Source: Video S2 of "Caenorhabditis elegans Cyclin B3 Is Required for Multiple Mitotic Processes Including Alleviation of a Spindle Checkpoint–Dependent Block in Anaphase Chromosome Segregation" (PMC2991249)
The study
The authors deplete CYB-3, one of four B-type cyclins in C. elegans, by feeding young hermaphrodites (L4 larvae) bacteria expressing cyb-3 dsRNA, and film fertilized oocytes and early embryos to test what this cyclin does in meiosis and mitosis.

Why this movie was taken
It follows the meiotic divisions of the oocyte nucleus in a fertilized oocyte from a cyb-3(RNAi)-treated hermaphrodite of strain OD57; Video S1 is the control(RNAi) counterpart. mCherry::histone H2B (red) marks chromosomes and GFP::α-tubulin (green) marks microtubules, including spindles. Single panel, red and green merged (label 'Composite', Z = 28.00). Several cells are in view; the caption does not say which is the fertilized oocyte of interest. The printed clock runs from about 786 s to 2617 s over 61 frames, about 30 s apart. Playback is 2.5 frames/s. No scale bar is visible in the frames supplied.

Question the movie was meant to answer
After fertilization, how do the oocyte's chromosomes and meiotic spindle behave, and where do they go, when CYB-3 is depleted?

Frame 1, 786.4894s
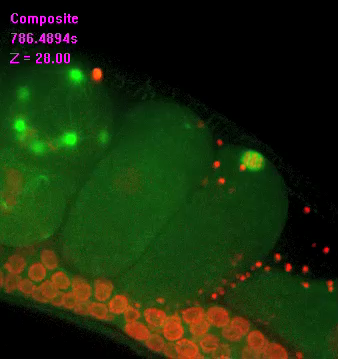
We are looking into the reproductive tract of an intact hermaphrodite. Along one edge, germline nuclei carry histone-labelled chromatin in hollow shells, as expected of meiotic prophase. Ovulated oocytes are fertilized in the spermatheca, and the compact H2B spots scattered around the large cells are most likely sperm nuclei. Normally, fertilization is followed by two meiotic divisions on a small spindle without centrosomes. It sits at the cortex so that each division discards one chromosome set in a polar body; the remaining set forms the oocyte pronucleus and joins the sperm's. Cyclin B–CDK activity drives entry into these divisions, and its loss permits exit. Depleting CYB-3 asks whether the other B-type cyclins suffice.

The likely subject is the cell nearest the sperm, whose compact tubulin-rich spindle lies just beneath the cortex. H2B-labelled chromosomes form separate streaks within it, so the cell is in meiosis, probably before or around metaphase I, although one frame cannot settle the stage. Its older neighbour shows a faint, diffuse chromatin patch, perhaps a pronucleus, and a weak tubulin focus far from it, next to a compact H2B body at the cell's edge; these may be young centrosomes near a polar body. Beyond that, an embryo has at least seven tubulin foci, probably mitotic centrosomes, with dim chromatin between some and a probable polar body at its edge. A rounded cell beside it, on the germline side, holds a large irregular chromatin mass without bright foci, so the two are at different cell-cycle stages. Whether the many poles reflect several cells or defective division is unclear here.

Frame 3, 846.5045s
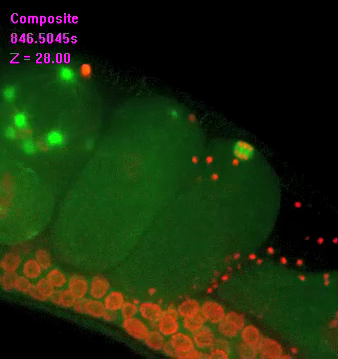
The youngest oocyte's meiotic spindle is reorganizing within a minute: it becomes smaller and rounder, and the H2B-labelled chromosomes, earlier several streaks through its width, now lie mainly toward opposite rims with tubulin between them. That fits late metaphase or early anaphase I. In wild-type oocytes, the anaphase-promoting complex drives spindle shortening and rotation, then homologs move apart and microtubules fill the gap between them. If so, this cell can progress despite CYB-3 depletion. A tilted spindle seen partly end-on, with chromosomes ringing its microtubules, would look similar, so wider separation is needed to confirm anaphase. The nearby H2B spot stays beside the spindle; it is probably a sperm nucleus, though a stray chromosome is not excluded.

In the older embryo, the bright tubulin foci keep roughly the same arrangement and the dim chromatin stays between some of them without visible separation, so its mitotic state has not resolved. One edge focus fades, possibly by leaving the focal plane.

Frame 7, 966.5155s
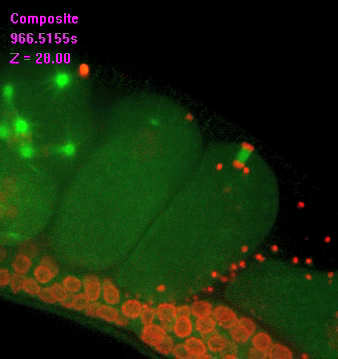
The youngest oocyte is completing anaphase I chromosome segregation: its H2B-labelled chromosomes now form two compact sets, one at the cortex and one inward, with tubulin confined between them. This settles the earlier doubt about an end-on spindle. The sets part steadily, fastest at first, then slow as the tubulin bridge narrows. In wild-type oocytes such central microtubules push homologs apart while the poles lose theirs. The perpendicular axis positions the outer set for a polar body, though none has visibly pinched off. CYB-3-depleted oocytes can thus separate chromosomes, unless some CYB-3 remains. The nearby H2B spot shifts around the inner set rather than trailing between the sets, favouring sperm over a lagging chromosome.

The neighbouring zygote is bringing chromatin and centrosome together. Its diffuse chromatin patch and its tubulin focus approach from opposite directions, the chromatin covering more ground, and the gap closes by about three quarters in two minutes. This fits pronuclear migration, in which dynein normally carries the oocyte pronucleus along the sperm aster's microtubules; the second pronucleus is not resolved.

In the oldest embryo, one pair of poles draws roughly half again farther apart while the dim chromatin stays between them, without resolving into two sets. Pole separation may be proceeding without chromosome separation, but the chromatin may be out of focus.

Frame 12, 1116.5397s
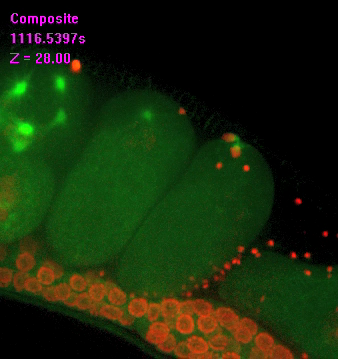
The youngest oocyte is finishing meiosis I. Its two chromosome sets move a little farther apart as the tubulin bridge thins to a strand, reaching their widest separation about 90 s in. They then come closer as the bridge collapses, and the inner set ends nearer the cortex. The chromatin of both sets has become rounder, and the outer set has slid sideways along the cell edge. Tubulin now lies as a small irregular patch between and beside them, perhaps midzone remnant, perhaps the first meiosis II microtubules around the inner set. Normally the outer set is pinched off as the first polar body; its position fits that, but no membrane marks a completed cut. The adjacent H2B spot moves away independently, further favouring sperm.

In the oldest embryo, the outer pole of the stretched pair swings toward another pole during roughly the last minute, trailing microtubules, probably as the spindle or its cell rotates. Two separated chromatin sets still cannot be resolved there.

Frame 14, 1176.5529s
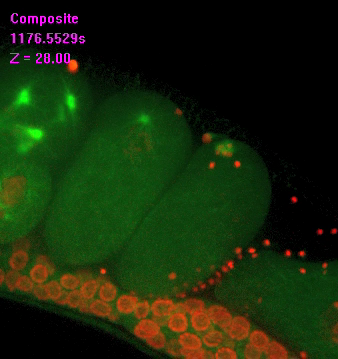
The youngest oocyte is now building its meiosis II spindle. Within 30 s its inner H2B-labelled mass loosens, and by the end separate chromosomes surround and overlap a broader tubulin patch. That favours the second option raised before: microtubules are assembling around the retained chromosomes, as in normal acentrosomal assembly, rather than midzone simply decaying. CYB-3 depletion therefore has not blocked entry into the second division, and other cyclins or residual CYB-3 could supply the CDK activity. The outer set slides farther along the cell edge and rounds up, trailing a thinning tubulin strand, as expected of a first polar body, although the cut itself is not visible. Two compact H2B spots lie below. Normally only one sperm enters, so at least one is probably outside the egg, above or below it.

In the neighbour, the chromatin looks more threadlike beside a brighter tubulin focus, probably a centrosome with a condensing pronucleus. The oldest embryo's poles elongate and shift, but chromosome separation remains unresolved.

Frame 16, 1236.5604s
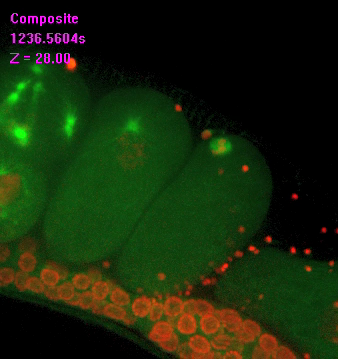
The youngest oocyte is consolidating its meiosis II spindle. GFP::α-tubulin strengthens from a ragged patch into a compact, rounded mass, while the loosely scattered H2B-labelled chromosomes draw together inside it, probably as microtubules capture and congress them. No separated sets are visible, so it is most likely in prometaphase or near metaphase II. The presumptive first polar body stays at the cell edge and its tubulin strand has nearly faded, consistent with separation. The two H2B spots below drift together away from the spindle, one dimming, so neither behaves like a chromosome attached to it.

In the neighbour, the tubulin focus enlarges into a small aster beside a more rounded chromatin network, fitting a maturing centrosome next to a pronucleus.

In the oldest embryo, two poles stretch into paired lobes and further foci come into view. Known worm centrosomes flatten and split during late mitosis, so these centrosomes are probably separating, although focal shifts contribute. Separated chromosomes still cannot be resolved there.

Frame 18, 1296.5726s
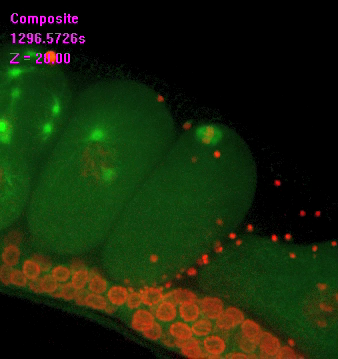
The youngest oocyte appears to have reached metaphase II. Its H2B-labelled chromosomes have lined up in a narrow column across the middle of the spindle, and tubulin has lengthened on both sides into a bipolar oval. The spindle lies roughly parallel to the cortex, as wild-type metaphase spindles do before anaphase-promoting complex activity rotates them. So this CYB-3-depleted cell can congress chromosomes twice. The two H2B spots, which had been drifting away, swing together beneath the spindle, consistent with being carried by cytoplasmic or tissue movement.

In the neighbour, a second tubulin focus appears across the threadlike chromatin from the first, faint and then brighter. It is probably the partner centrosome entering focus as the cell prepares for its first mitosis. The whole complex shifts toward the cell centre, resembling the dynein-driven centring known in worm zygotes.

The oldest embryo's paired lobes beside this neighbour separate into two distinct foci, supporting centrosome splitting. Its chromosomes remain unresolved.

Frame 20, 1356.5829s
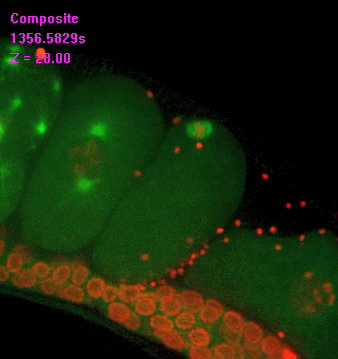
The neighbouring zygote is setting up its first mitotic spindle. Its second centrosome moves around the chromatin to face the first, and the pair spreads roughly a third farther apart, lining up nearer the cell's long axis. This fits the dynein-driven rotation known in worm zygotes, though the second centrosome may also be shifting in depth. The chromatin between them gathers into coarser clumps but forms no plate, so it is probably still in prophase or early prometaphase.

The youngest oocyte holds its meiosis II spindle near metaphase. Chromosomes stay central, in a somewhat broader block flanked by tubulin, without separating or rotating, and the presumptive polar body keeps its place beside it. A one-minute pause is not evidence of arrest.

In the oldest embryo, the two recently split foci move about twice as far apart, consistent with centrosomes separating for another cycle; no separated chromosomes are resolvable. Beyond the sperm, the next oocyte's nucleus shows discrete condensed chromosomes, probably diakinesis bivalents.

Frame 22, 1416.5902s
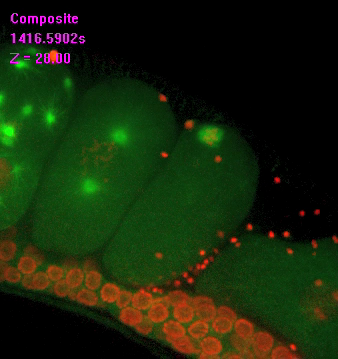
The youngest oocyte is still holding its meiosis II spindle. The tubulin oval changes length and width by only about a twentieth, its area stays the same, and the H2B-labelled chromosomes look clumpier within it without forming two sets. In the control movie, the meiosis II spindle shrinks clearly before sister chromatids part, so nothing here indicates that this cell is leaving metaphase II; the clumpier look could come from a slightly tilted spindle. The H2B spot beneath drifts away while its partner fades, still behaving independently of the spindle.

The neighbouring zygote turns its centrosome pair onto the cell's long axis, by roughly 15 degrees, with little further separation. This strengthens the case for rotation, in wild type driven by cortical dynein pulling on astral microtubules. Its chromatin sharpens into thin threads between the poles, fitting continued prophase condensation without congression.

In the oldest embryo, the focus facing this zygote shifts outward and displays a radiating aster, probably from astral growth or better focus. The adjacent germline-side cell keeps its rounded, histone-labelled nucleus, and no chromosome separation can be seen.

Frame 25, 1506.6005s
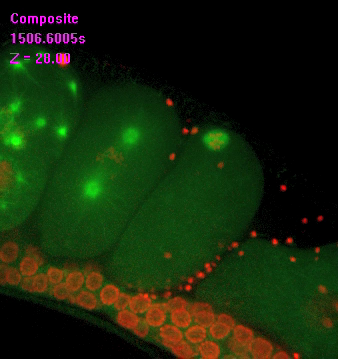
The neighbouring zygote is gathering its chromosomes toward its first mitosis. Its H2B-labelled threads contract into a smaller, irregular band between the centrosomes, mostly within the first minute, while the poles move roughly a tenth farther apart. Condensation, and possibly microtubule capture, probably drive this. The band remains nearer one pole and a faint piece lies toward the other, so it is not a metaphase plate; prometaphase is likely, though the single focal plane may hide chromosomes.

The youngest oocyte's meiosis II spindle keeps its size and oval shape along the cortex, while its clumped chromosomes now lie in roughly parallel rows. These could be sister sets starting to part or a plate seen obliquely; with no chromosome-free gap, anaphase II is unconfirmed.

Two H2B spots travel in file between this egg and the zygote, the leader stopping beside the presumptive polar body. Steady travel along the gap suggests sperm crawling outside the eggs. In the oldest embryo, faint chromatin lies between two foci, still unseparated.

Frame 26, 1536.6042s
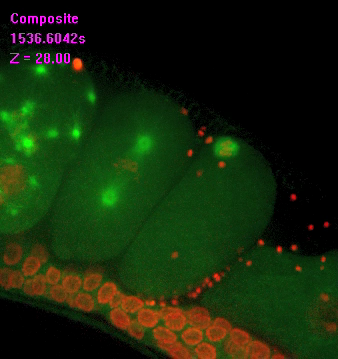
The oldest embryo now looks more like one with several spindle poles sharing common chromatin than one with neatly paired spindles. As the eggs slide together past the germline, another tubulin focus enters view, so at least three foci, joined by hazy microtubules, surround one dim H2B patch. Extra poles around undivided chromatin would fit centrosomes duplicating without chromosome segregation, but overlapping cells at different depths could look similar. Nearby, a pair of foci turns by roughly 25 degrees without separating; the broad histone-labelled nucleus persists.

The zygote remains in probable prometaphase: its chromosomes form a slightly more compact band while pole spacing barely changes. Its centrosomes look faintly hollow, consistent with tubulin concentrated around a dimmer core.

The youngest oocyte keeps its oval meiosis II spindle, with chromosomes in rows along the cortex but no clear gap, so anaphase II remains unconfirmed. H2B spots beside it rearrange independently, still favouring sperm; another stays deep at the opposite end and could be the fertilizing sperm's nucleus.

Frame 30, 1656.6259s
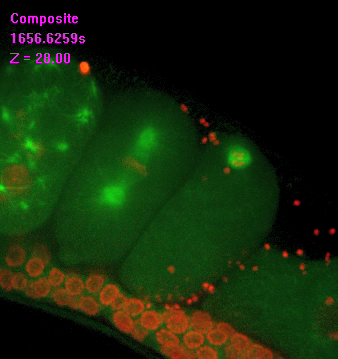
The zygote has completed congression and reached metaphase of its first mitosis. Over about 90 s its H2B-labelled chromosomes tighten from a ragged band into a straight plate midway between the centrosomes and square to their axis, so they can attach to and be balanced by both poles despite CYB-3 depletion. Pole spacing hardly changes. In the last half minute the lower centrosome broadens sharply while the plate stays single. Wild-type worm centrosomes flatten around anaphase, so the centrosome cycle may be advancing ahead of chromosome separation, but one or two frames cannot show that.

In the oldest embryo, the aster facing the zygote frays from a compact focus into a ragged star, and other foci fade. This resembles the centrosome breakup by cortical pulling known in late mitosis (PMC5829501), probably as mitotic activity falls. The nearby chromatin shows no resolvable separation.

The youngest oocyte's meiosis II spindle becomes rounder but not smaller, and its chromosomes lie in rows with tubulin between and around them. In the control movie, anaphase II shrinks the spindle and carries the two sets to its opposite rims. Rows still buried within a full-sized spindle therefore favour metaphase II seen at a tilt over early anaphase.

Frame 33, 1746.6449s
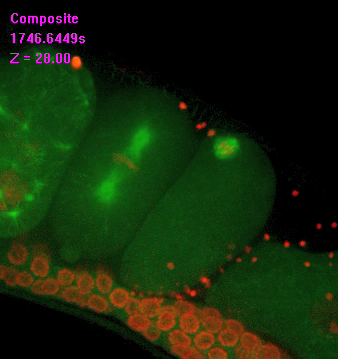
The zygote is holding at metaphase. Its H2B-labelled chromosomes stay in one tight plate square to the spindle for the full 90 s, while pole spacing fluctuates and ends about a tenth closer instead of growing. The lower centrosome's width also rises and falls from frame to frame but stays clearly broader than the upper one's, so it may be loosening, although nothing has yet come apart. Aligned chromosomes that do not part could mean the anaphase-promoting complex is still restrained, perhaps by the spindle checkpoint, but the wait is still too short to call a delay.

The youngest oocyte has not entered anaphase II. Its rows break up into a clumpy cluster, then a central oval group with tubulin around it, as expected if the rows were a tilted view. The spindle moves closer to the cortex. The H2B spot deep at the opposite end holds its place while sperm outside rearrange, favouring paternal chromatin.

In the oldest embryo, compact asters disperse into thin fibres, most clearly beside the zygote, consistent with continuing centrosome disassembly; its chromatin remains unresolved.

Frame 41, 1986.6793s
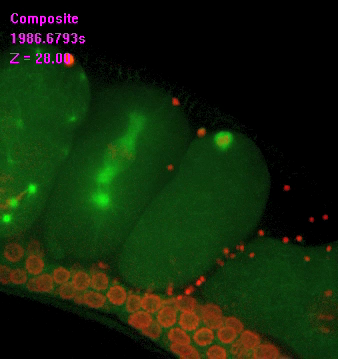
The zygote's centrosome cycle is now running ahead of its chromosomes. Its H2B-labelled plate stays single and aligned for about five minutes in all, whereas in the control first-mitosis movie an aligned plate parts within about two minutes. In the last minute, the lower centrosome splits into two foci that move apart, while the upper one stretches and the spindle lengthens. The plate then loosens into clumps across the midzone, with no sets moving poleward. CYB-3 depletion therefore appears to prevent timely anaphase without stopping centrosome progression. A checkpoint holding back the anaphase-promoting complex is one possible cause; in other work, the metaphase arrest of CYB-3-depleted worm embryos requires the spindle checkpoint (PMC7660922).

In the oldest embryo, the cell whose asters frayed keeps only weak remnants, and for a time a tubulin line runs to a notch in the embryo's outline, perhaps a cleavage furrow or cell boundary. Bright, compact foci gather instead around the large nucleus on the germline side, whose chromatin condenses into a strand stretched between two of them. One cell is probably leaving mitosis as another enters it.

The youngest oocyte's meiosis II spindle shrinks and rounds, its chromosomes clustering inside. It may be shortening before anaphase II, but no separation is visible.

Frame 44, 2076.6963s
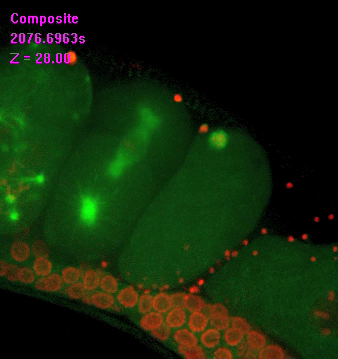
The zygote's split centrosome is now coming apart completely while its chromosomes stay together. One daughter focus moves off toward the lower cell end, more than doubling its distance from its sister, and grows into a large, elongated aster with radiating microtubules. Cortical dynein pulling on these is a likely cause. The sister stays at the spindle pole, and the spindle itself does not lengthen, so this is loss of a centrosome from a pole rather than anaphase B. In wild-type worms centrioles separate about two minutes after anaphase onset, but mitotic separation can proceed despite failed segregation in separase-depleted embryos (PMC3722485). The H2B-labelled chromatin fades to a single midzone patch, with no sets moving poleward; the half-spindles persist, so it has more likely slipped out of focus than decondensed at mitotic exit.

In the oldest embryo's cell now entering mitosis, one pole draws away trailing a tubulin strand, and the chromatin strand becomes clumps near the other foci, without two resolvable sets.

The youngest oocyte keeps a small, round spindle with clustered chromosomes. It is about 13 minutes past apparent metaphase II; in the control movie sister sets part about three minutes after the meiosis II spindle is built, so anaphase II is clearly delayed.

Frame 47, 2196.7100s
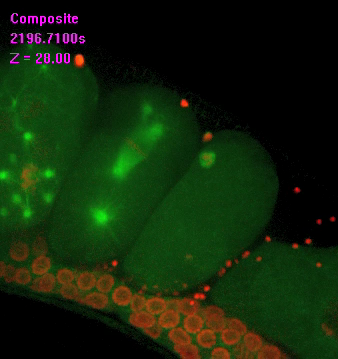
The zygote's chromosomes are still held in one plate nine minutes after alignment, their H2B-labelled chromatin sharply visible as a thin band square to the spindle. Meanwhile the upper pole also resolves into two foci that separate. Both centrosomes have therefore split around unsegregated chromosomes. The detached lower aster rounds up and shrinks but travels little farther, as if the cortical pull had eased.

In the oldest embryo's mitotic cell, chromatin draws into one compact clump surrounded by at least six tubulin foci, some linked to it by microtubules. More than two poles around shared chromatin could follow if centrosomes had duplicated in an earlier cycle without chromosome segregation or cleavage, though stacked cells remain possible. The adjoining cell, which left mitosis earlier, keeps only dispersed tubulin and a faint nucleus.

The youngest oocyte's spindle moves away from the polar body along the side facing the zygote, and its tubulin thins to a smaller shell around clustered chromosomes, probably losing microtubules or seen end-on. No anaphase II is visible. The deep H2B spot briefly carries tubulin signal, fitting paternal chromatin with its centrioles.

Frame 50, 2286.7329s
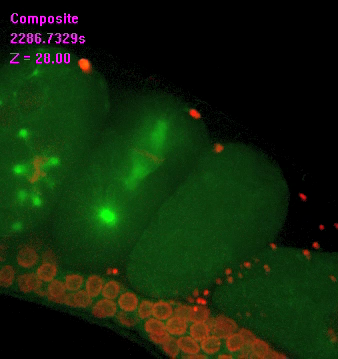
The zygote's chromosomes are still held together more than ten minutes after alignment, and its spindle keeps its microtubules. The H2B-labelled band stays single across the midzone while the poles spread slightly and the total GFP::α-tubulin in the spindle does not fall, so this lengthening is not segregating chromosomes. The detached centrosome brightens and sends out long astral microtubules, probably as it recruits more nucleating material. The upper pole's second focus fades beside the pole within a minute, by merging with it or leaving the focal plane.

In the oldest embryo's mitotic cell, the compact chromatin clump stretches into a branched strand between two foci that draw closer together, with further foci below. Pulling or alignment by several poles is plausible, but no sets part.

The youngest oocyte's meiosis II spindle moves farther inward from the polar body. It first appears as a rounder tubulin shell with clustered chromosomes, then shrinks, and both labels vanish together. Chromatin should outlast microtubule loss, so the spindle has probably left the focal plane; whether anaphase II followed is unknown. The probable paternal chromatin also disappears after briefly sharpening with tubulin.

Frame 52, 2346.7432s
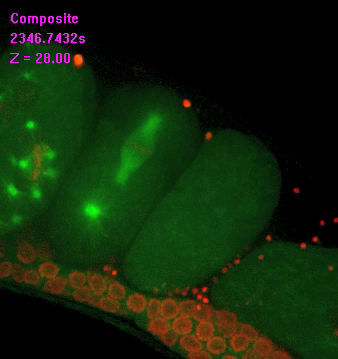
The zygote is keeping its mitotic spindle, still without anaphase more than eleven minutes after alignment. GFP::α-tubulin fills both half-spindles continuously, the H2B-labelled plate stays single across the middle, and the spindle barely changes length. Its microtubules converge on narrow, tapered ends without large asters. The detached centrosome, by contrast, keeps a radiating aster, somewhat smaller and dimmer, and edges away from the spindle. The chromosome-bound spindle thus persists without that centrosome, held together probably by kinetochore fibres and crosslinking motors.

In the oldest embryo's mitotic cell, the branched chromatin lengthens into a narrow column, with one tubulin focus on one side and two on the other. This resembles alignment in a multipolar spindle; no sets part.

The youngest oocyte shows only its polar body at the edge. With its spindle still out of view, the outcome of meiosis II remains unknown.

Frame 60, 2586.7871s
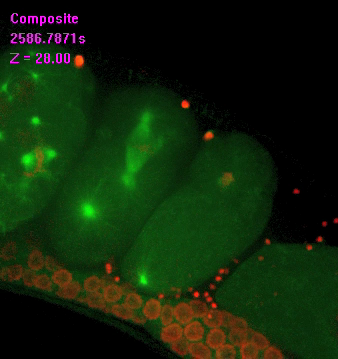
The youngest oocyte is probably leaving meiosis with its maternal chromatin undivided. About 30 s into this interval hazy tubulin reappears almost where the spindle was last seen, already well inside the cell; H2B then fills in as a single irregular clump, which moves further inward as its tubulin becomes scant. Only one polar body is visible. This suggests that meiosis II ended without separating sister chromatids, although the spindle was out of view for about a minute and a second polar body could lie in another plane. The cell's smooth outline becomes lobed and notched around the chromatin end, resembling the cortical ruffling that normally follows meiosis. At the opposite end, a bright tubulin focus appears and grows in the last minute beside a faint H2B haze, probably the sperm centrosomes recruiting nucleating material; maternal KCA-1 normally silences them during meiosis (PMC11288632).

The zygote's chromosomes remain together over fifteen minutes after alignment. Its spindle turns roughly 15 degrees without lengthening and frays at one side and a pole, while the plate becomes clumpier. The detached aster temporarily elongates.

In the oldest embryo's mitotic cell, several outlying foci disperse, consistent with centrosome disassembly, while two bright poles still flank bent, undivided chromatin.

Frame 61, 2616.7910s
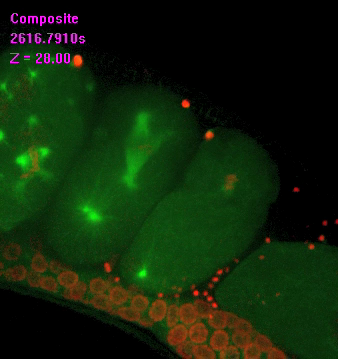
The zygote's detached centrosome is dividing again while its chromosomes stay together. Within 30 s, its single round aster becomes two unequal, touching tubulin foci with microtubules still radiating from both. This is probably a centriole pair disengaging and being pulled apart, and because it follows the temporary elongation noted earlier, splitting is more likely than a focal change. The H2B-labelled plate remains single nearly sixteen minutes after alignment, and the spindle sends a microtubule arm out to one side, so its bipolar shape is failing without anaphase.

The oldest embryo's mitotic cell shows a similar mismatch: microtubule arms form a rough cross around one bent chromatin mass.

In the youngest oocyte, the maternal chromatin lengthens by about a fifth into two touching lobes with scant tubulin beside them. No gap opens, and both lobes lie deep in the cell, where neither could be discarded in a polar body. The probable sperm aster stays bright at the opposite end. With one polar body visible, the movie suggests that CYB-3-depleted oocytes complete anaphase I but probably fail at anaphase II, though a single focal plane cannot prove it.

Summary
Cyclin B–CDK activity drives cells into division, and its loss lets them leave. The youngest oocyte separates homologous chromosomes on its acentrosomal spindle (846–967 s), and the outer set stays at the cortex as a presumptive polar body. Microtubules rebuild around the retained set (1177 s), which reaches apparent metaphase II by 1297 s. Its chromosomes then remain together while the spindle shrinks and rounds (from about 1900 s) and moves inward (from about 2140 s). After about a minute out of focus (2287–2347 s) it reappears at a similar depth, loses its tubulin, and by 2617 s is one two-lobed chromatin clump. The cell outline ruffles from about 2467 s and a probable sperm aster appears at the opposite end from 2527 s. The neighbouring zygote unites chromatin and centrosome (786–967 s), aligns its chromosomes by 1657 s and holds them together until 2617 s, yet from about 1960 s its lower centrosome splits, and one daughter leaves the spindle and later divides again. In the oldest embryo, one cell's asters disassemble while another enters mitosis with many tubulin foci around undivided chromatin. Chromosome capture and alignment thus continue, as does the centrosome cycle, while chromosome separation stalls.

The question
The movie answers largely. Meiosis I proceeds: two separating sets are clear by 967 s, and the outer one stays at the edge, although its abscission is not resolved. Meiosis II assembles (1237–1297 s) but shows no anaphase through 2257 s, about 16 minutes after apparent metaphase. In the control movie, the sister sets part about three minutes after the meiosis II spindle has formed, and a second polar body follows. Here the retained chromatin moves inward as one clump, with only one polar body visible. The likeliest reading is that sister chromatids fail to segregate and all remain in the egg. The gap at 2287–2347 s and the single focal plane leave a hidden event possible but unlikely. One oocyte cannot give the penetrance.

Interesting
First, the zygote's detached centrosome builds a larger aster than the spindle poles (2077 s), while the chromosome-bound spindle persists without it. Centrosome disengagement may escape whatever blocks anaphase; mitotic centrioles also separate in separase-depleted worm embryos whose chromosomes do not segregate (PMC3722485). I am fairly sure of the detachment, less of its cause. Other work links the CYB-3 arrest in embryos to the spindle checkpoint (PMC3411242, PMC7660922); centriole and kinetochore markers, with co-depletion of mdf-1 or mdf-2, would test whether releasing the checkpoint restores the order of events.

Second, the oldest embryo's cells are out of step. The asters that fray (1657–1747 s) belong to one cell, and the compact foci (1987 s onward) gather around a nucleus in another, so this is not proof that one cell keeps cycling. The many poles around one chromatin mass still suggest earlier centrosome duplication without segregation. Confidence is moderate to low because cells overlap. Isolated embryos imaged in z-stacks with membrane and nuclear-envelope markers would settle this.

Third, the oocyte apparently abandons its cortical meiotic spindle, ruffles its cortex and grows a sperm aster with its chromatin still clumped. Meiotic exit may not require sister separation. Confidence is moderate; three-dimensional imaging with cohesin, separase and nuclear-envelope markers could test it.

